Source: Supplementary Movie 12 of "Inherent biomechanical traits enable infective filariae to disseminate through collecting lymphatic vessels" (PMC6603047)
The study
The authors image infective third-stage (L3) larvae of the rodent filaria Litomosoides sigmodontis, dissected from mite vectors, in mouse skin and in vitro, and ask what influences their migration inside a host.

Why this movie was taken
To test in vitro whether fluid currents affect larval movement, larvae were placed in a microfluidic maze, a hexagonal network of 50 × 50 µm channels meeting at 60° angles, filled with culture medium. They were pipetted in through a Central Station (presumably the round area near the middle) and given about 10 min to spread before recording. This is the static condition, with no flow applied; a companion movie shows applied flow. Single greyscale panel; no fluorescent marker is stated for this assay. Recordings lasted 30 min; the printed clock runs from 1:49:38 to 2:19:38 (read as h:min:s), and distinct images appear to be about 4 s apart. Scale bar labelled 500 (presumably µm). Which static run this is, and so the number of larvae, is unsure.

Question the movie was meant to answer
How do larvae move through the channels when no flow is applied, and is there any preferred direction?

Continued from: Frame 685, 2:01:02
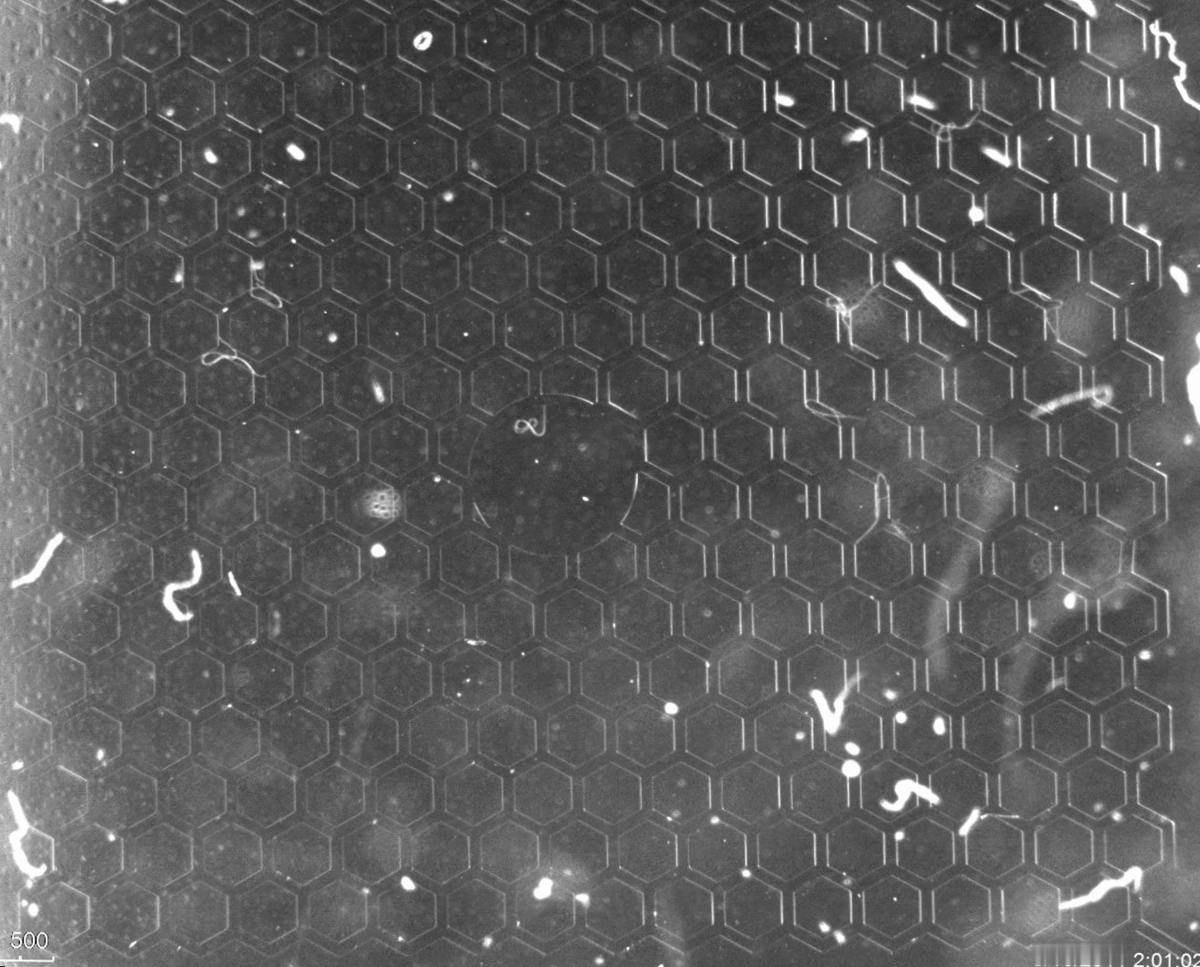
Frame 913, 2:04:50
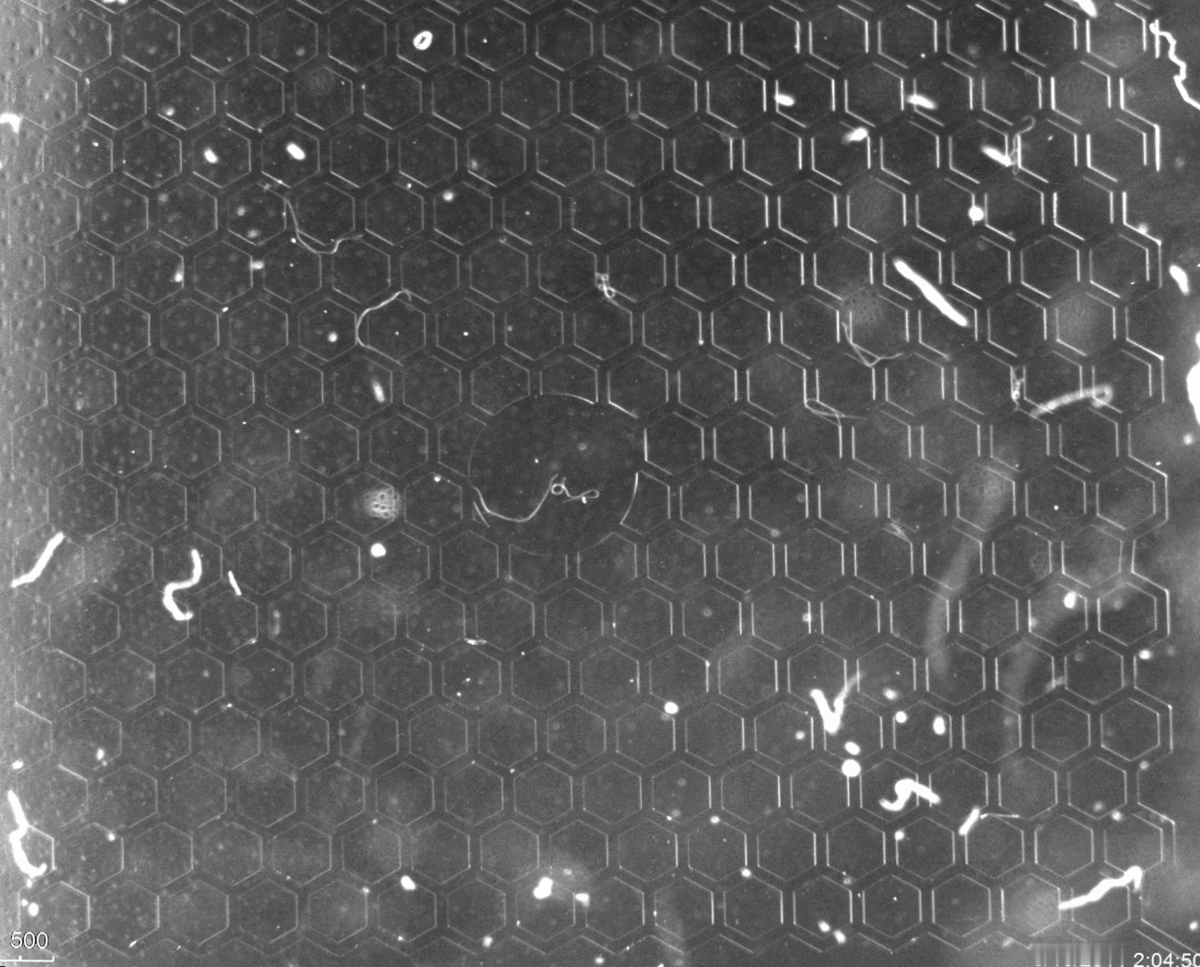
The larvae keep alternating travel with refolding, and being folded does not mean being stalled. The larva near the top leaves the upper still thread and moves about three hexagons inward, yet it looks tightly bunched each time it settles at a new junction, staying at one for roughly 36 s. This qualifies my idea that folding mainly marks reorientation; folds are probably also part of the stepping cycle.

The larva farther right first heads inward, tangles with the upper still thread, then reverses outward and ends about a row below its starting hexagon. Between these two visits the upper thread shifts about one hexagon edge and then stays there, which could be dragging or a short crawl of its own. The upper-right larva shuttles out and back. On the left, one approaches the Station and climbs away, while its neighbour mostly refolds before extending.

The lower larva passes the lower parked one, moves inward and descends, then doubles up to the rim and enters the Station at about 2:04:42. By then the first larva has spent about 12 minutes inside, coiling and stretching without leaving, even with its body along the rim. The chamber now holds two larvae. Reversals and mixed headings still indicate undirected searching.

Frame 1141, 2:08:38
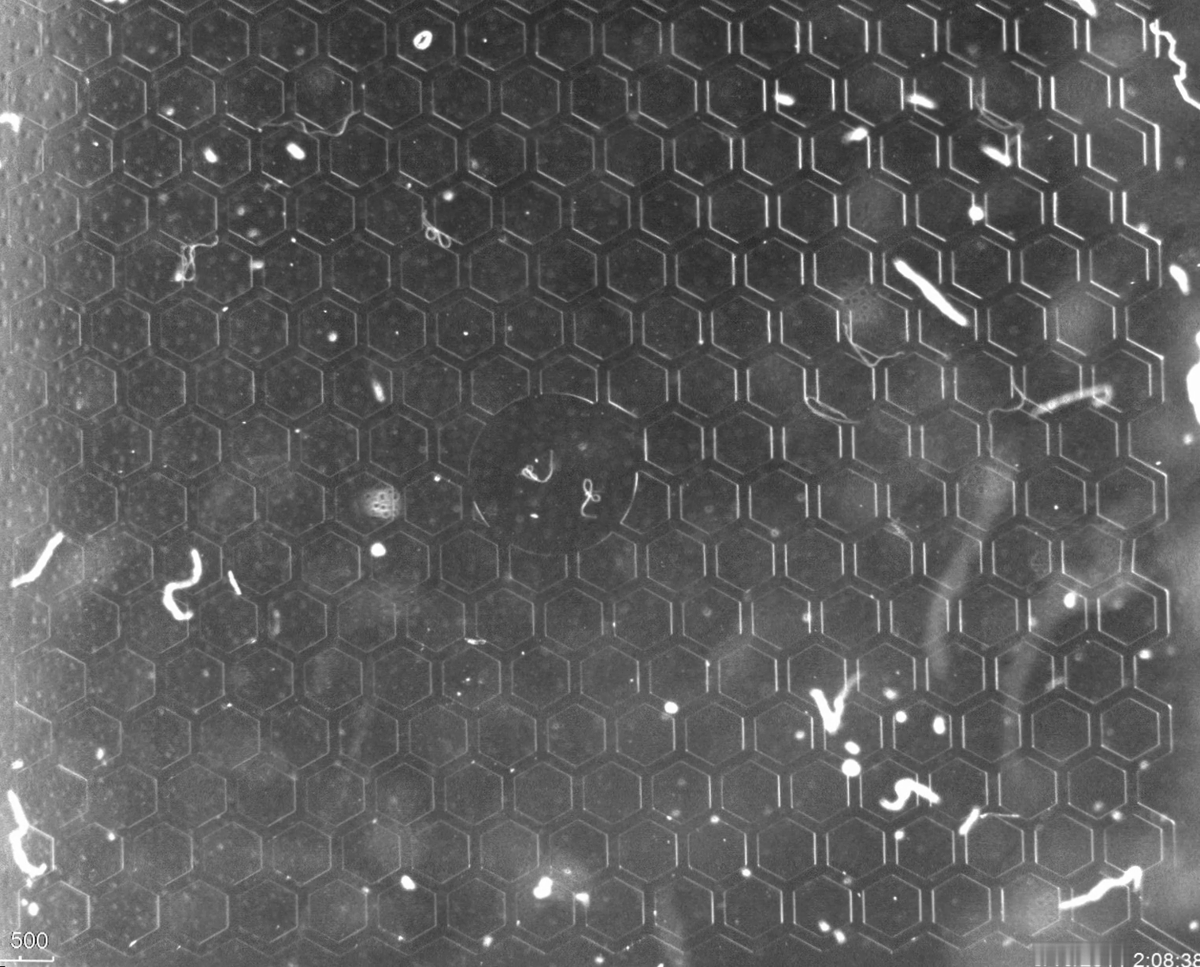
The larvae keep moving without settling on a direction, and the two now in the Central Station both stay there. They are sometimes one coiled and one stretched, with one reaching the rim, and both end coiled inside. Their different postures fit independent undulation with little to push on. Their bodies also shove aside a loose speck that had lain still in the chamber for 15 minutes, so the fluid there moves when larvae stir it and otherwise hardly at all.

The larva near the top joins the two on the left, and the three pass close enough that identities become uncertain. One then stays knotted at about the same junction for nearly two minutes, its loops still changing: active muscle with almost no net travel. Another climbs about two hexagons, while a third folds near the left margin.

The upper-right larva again shuttles inward and back. One beside the bright rod descends, turns inward, then returns to the rod. Both parked threads keep their places, but the free tip of the lower one flicks and an end of the upper one shifts with no neighbour near, so the upper is probably a live larva too. Such returning excursions favour undirected searching, though I cannot tell whether spontaneous reversals or wall contact cause them.

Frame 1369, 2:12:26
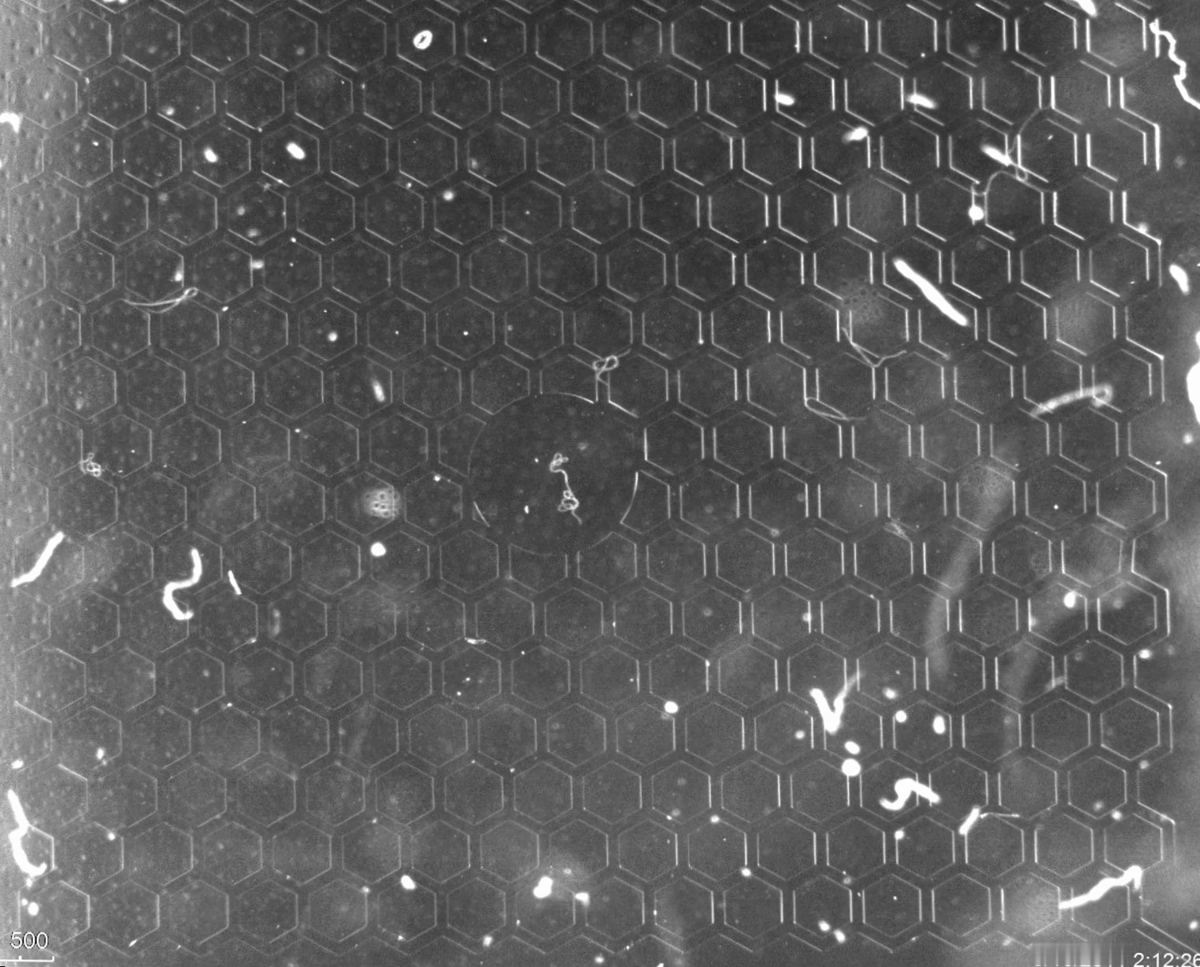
The larvae still search independently, and the same crawling machinery gives either sustained travel or a long stay at one junction. The larva beside the bright rod makes this interval's clearest run: it leaves and climbs about four hexagons, apparently joining the region of the upper-right larva, where I can no longer tell the two apart. On the left, one larva descends along the margin and then folds, while its neighbour descends to that row and shuttles outward and inward twice along nearly the same channels.

The knotted larva shifts about one hexagon, keeps refolding there for over two minutes, then drops to the Station's edge within about 40 s. Its muscle was active throughout, so the pause was probably in net propulsion or path choice, not exhaustion.

Both Station larvae stretch to the rim at times without exiting and finish coiled almost in contact, which could be chance in a shared chamber or mutual entanglement. The two parked threads hold their junctions while their ends keep flicking or shifting with nothing touching them, as resting live larvae would. Outward, inward and sideways travel coexist, again showing no common heading.

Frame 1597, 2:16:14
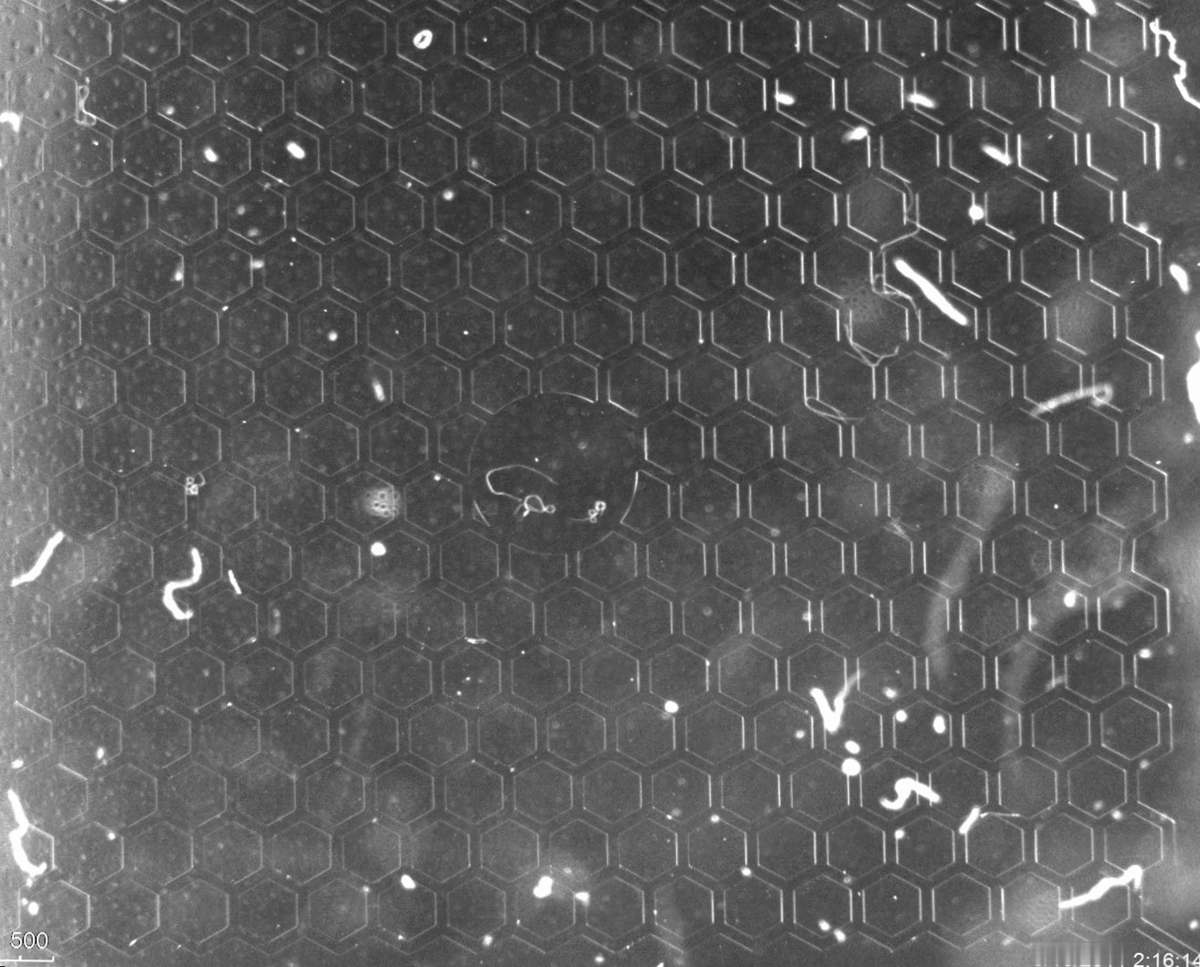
The larvae still crawl on individual headings, and the open chamber probably retains them more readily than it releases them. The knotted larva at the Station's edge slips inside within about 40 s, making three larvae there; they stretch, curl and coil out of phase, with none seen leaving. Since one did exit early in the movie, this is probably weak propulsion without close walls, perhaps with some entanglement, rather than attraction to the Station.

The two larvae that merged at the upper right now separate clearly. One runs inward in a nearly straight line, covering about four hexagons in 48 s to within about two of the Station, then reverses and threads past the upper parked larva. The other shuttles near its junction before descending, and they finish close together or overlapping beside the thick rod. On the left, one larva climbs about five rows toward the top, then turns back down along the margin; its neighbour unfolds inward by one or two hexagons and recoils. The lower parked larva still flicks its tip without leaving its channel, and the upper one keeps its junction after the visitor passes. Even fast runs reverse, and headings remain unshared.

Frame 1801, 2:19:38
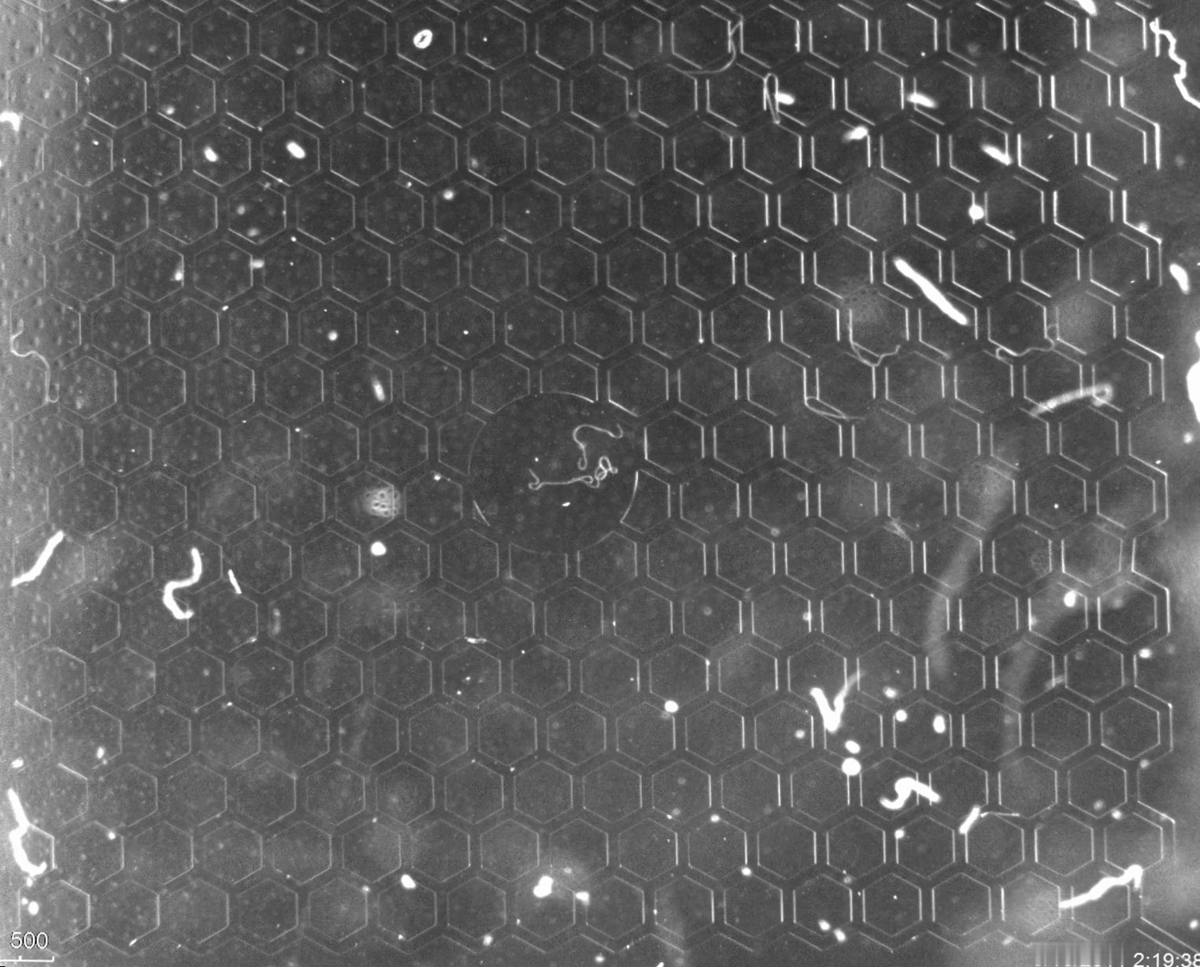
The larvae end the 30 minutes still motile and still taking separate headings. The two overlapping beside the thick rod part: one climbs inward to the top of the maze, while the other skirts the rod and drifts outward and down. The left-margin larva descends about four rows along the edge, then bunches and unfolds. Its neighbour climbs obliquely inward, and in its last run covers nearly four hexagons in 36 s, fold by stretch, to arrive beside the top larva.

The three Station larvae uncoil, touch the rim and recoil without any seen leaving, finishing clustered and overlapping. Weak thrust away from walls and mutual entanglement both remain possible. Of the two parked threads, the upper one swings its inner end out across a junction, draws it back and lifts it up the channel again with no larva touching it, so it is a live larva that is moving without travelling.

Runs go inward, outward and sideways while wall-bound specks stay fixed, so this static run looks like self-powered, undirected searching with frequent reversals. A subtle bias could still hide in so few tracks; any steering by currents needs the flow run.

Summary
*Litomosoides* L3 larvae crawl by sending muscle-driven bends along a pressurised body and pushing against channel walls. From 1:49:38, about eight larvae alternated between bunching at junctions and stretching along channels, with steps lasting seconds (1:51:30); seven roamed to the end. A loose speck in the Central Station lay still for 15 minutes until larvae shoved it, so bulk flow was not carrying them.

Runs of several hexagons occurred, the fastest about one hexagon per 10–12 s, but were often reversed. The upper-left larva reached the left margin by 1:56:26, then turned back by 2:01:02. Others shuttled locally or stayed knotted while flexing (2:08:38 to 2:12:26).

One larva left the Station early and re-entered by about 1:52:42. A second entered at about 2:04:42 and a third at about 2:13:06; none left before 2:19:38, coiling and stretching with little travel. Away from walls, bends probably gain little thrust; *C. elegans* likewise swims poorly in open fluid and far faster among posts (PMC2430527).

Two threads right of the Station mostly stay in place but are living. The lower one crawled round most of a hexagon, parked by about 1:52:10 and then only flicked its tip. The upper one shifted about one hexagon edge among tangled neighbours before 2:04:50, and later swung an end on its own.

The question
Largely answered for this run. Without flow, the larvae move under their own power, by fold-and-stretch crawling with frequent reversals and sideways turns. The 8 s to 1:51:30 show the stepping; the runs and returns by 1:56:26, 2:01:02 and 2:16:14 show changing headings. Inward, outward and sideways travel coexist to 2:19:38. Averaged over about 1,800 four-second steps outside the Station, displacement was zero within error along both axes of the maze, although a typical step was about a fifth of a hexagon, so there is no detectable shared direction.

This does not exclude a weak bias. A drift of a few hexagons over 30 minutes would escape this average, larvae are few, identities are lost at crossings, and the active ones stay almost entirely level with or above the Station, which could reflect loading or clogged channels rather than choice. Only the companion flow movie can show steering by currents.

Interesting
1. Larvae accumulate in the Central Station: one at 1:49:38, two from about 2:04:42, three from about 2:13:06. Open space may trap them through weak thrust or entanglement; attraction is another explanation. The rise is secure, the cause a guess. Compare exit times for single and grouped larvae, in chambers of different sizes and with posts added for grip.

2. Larvae differ greatly in activity, and one changes state: after about two and a half minutes it stops crawling and stays parked for the remaining 27 minutes, its tip still flicking even after neighbours climb over it. That it is alive is fairly sure; whether it is resting, exhausted, damaged or physically snagged is not. Touch or warming, viability staining and longer recordings would help.

3. The half of the maze below the Station stays almost empty of active larvae throughout. The absence is moderately sure, though faint larvae could be missed. It could reflect starting positions, local searching, blocked channels, or a cue such as temperature, tilt or slight drift. Rotate the chip, load larvae evenly, and track beads and larvae together.

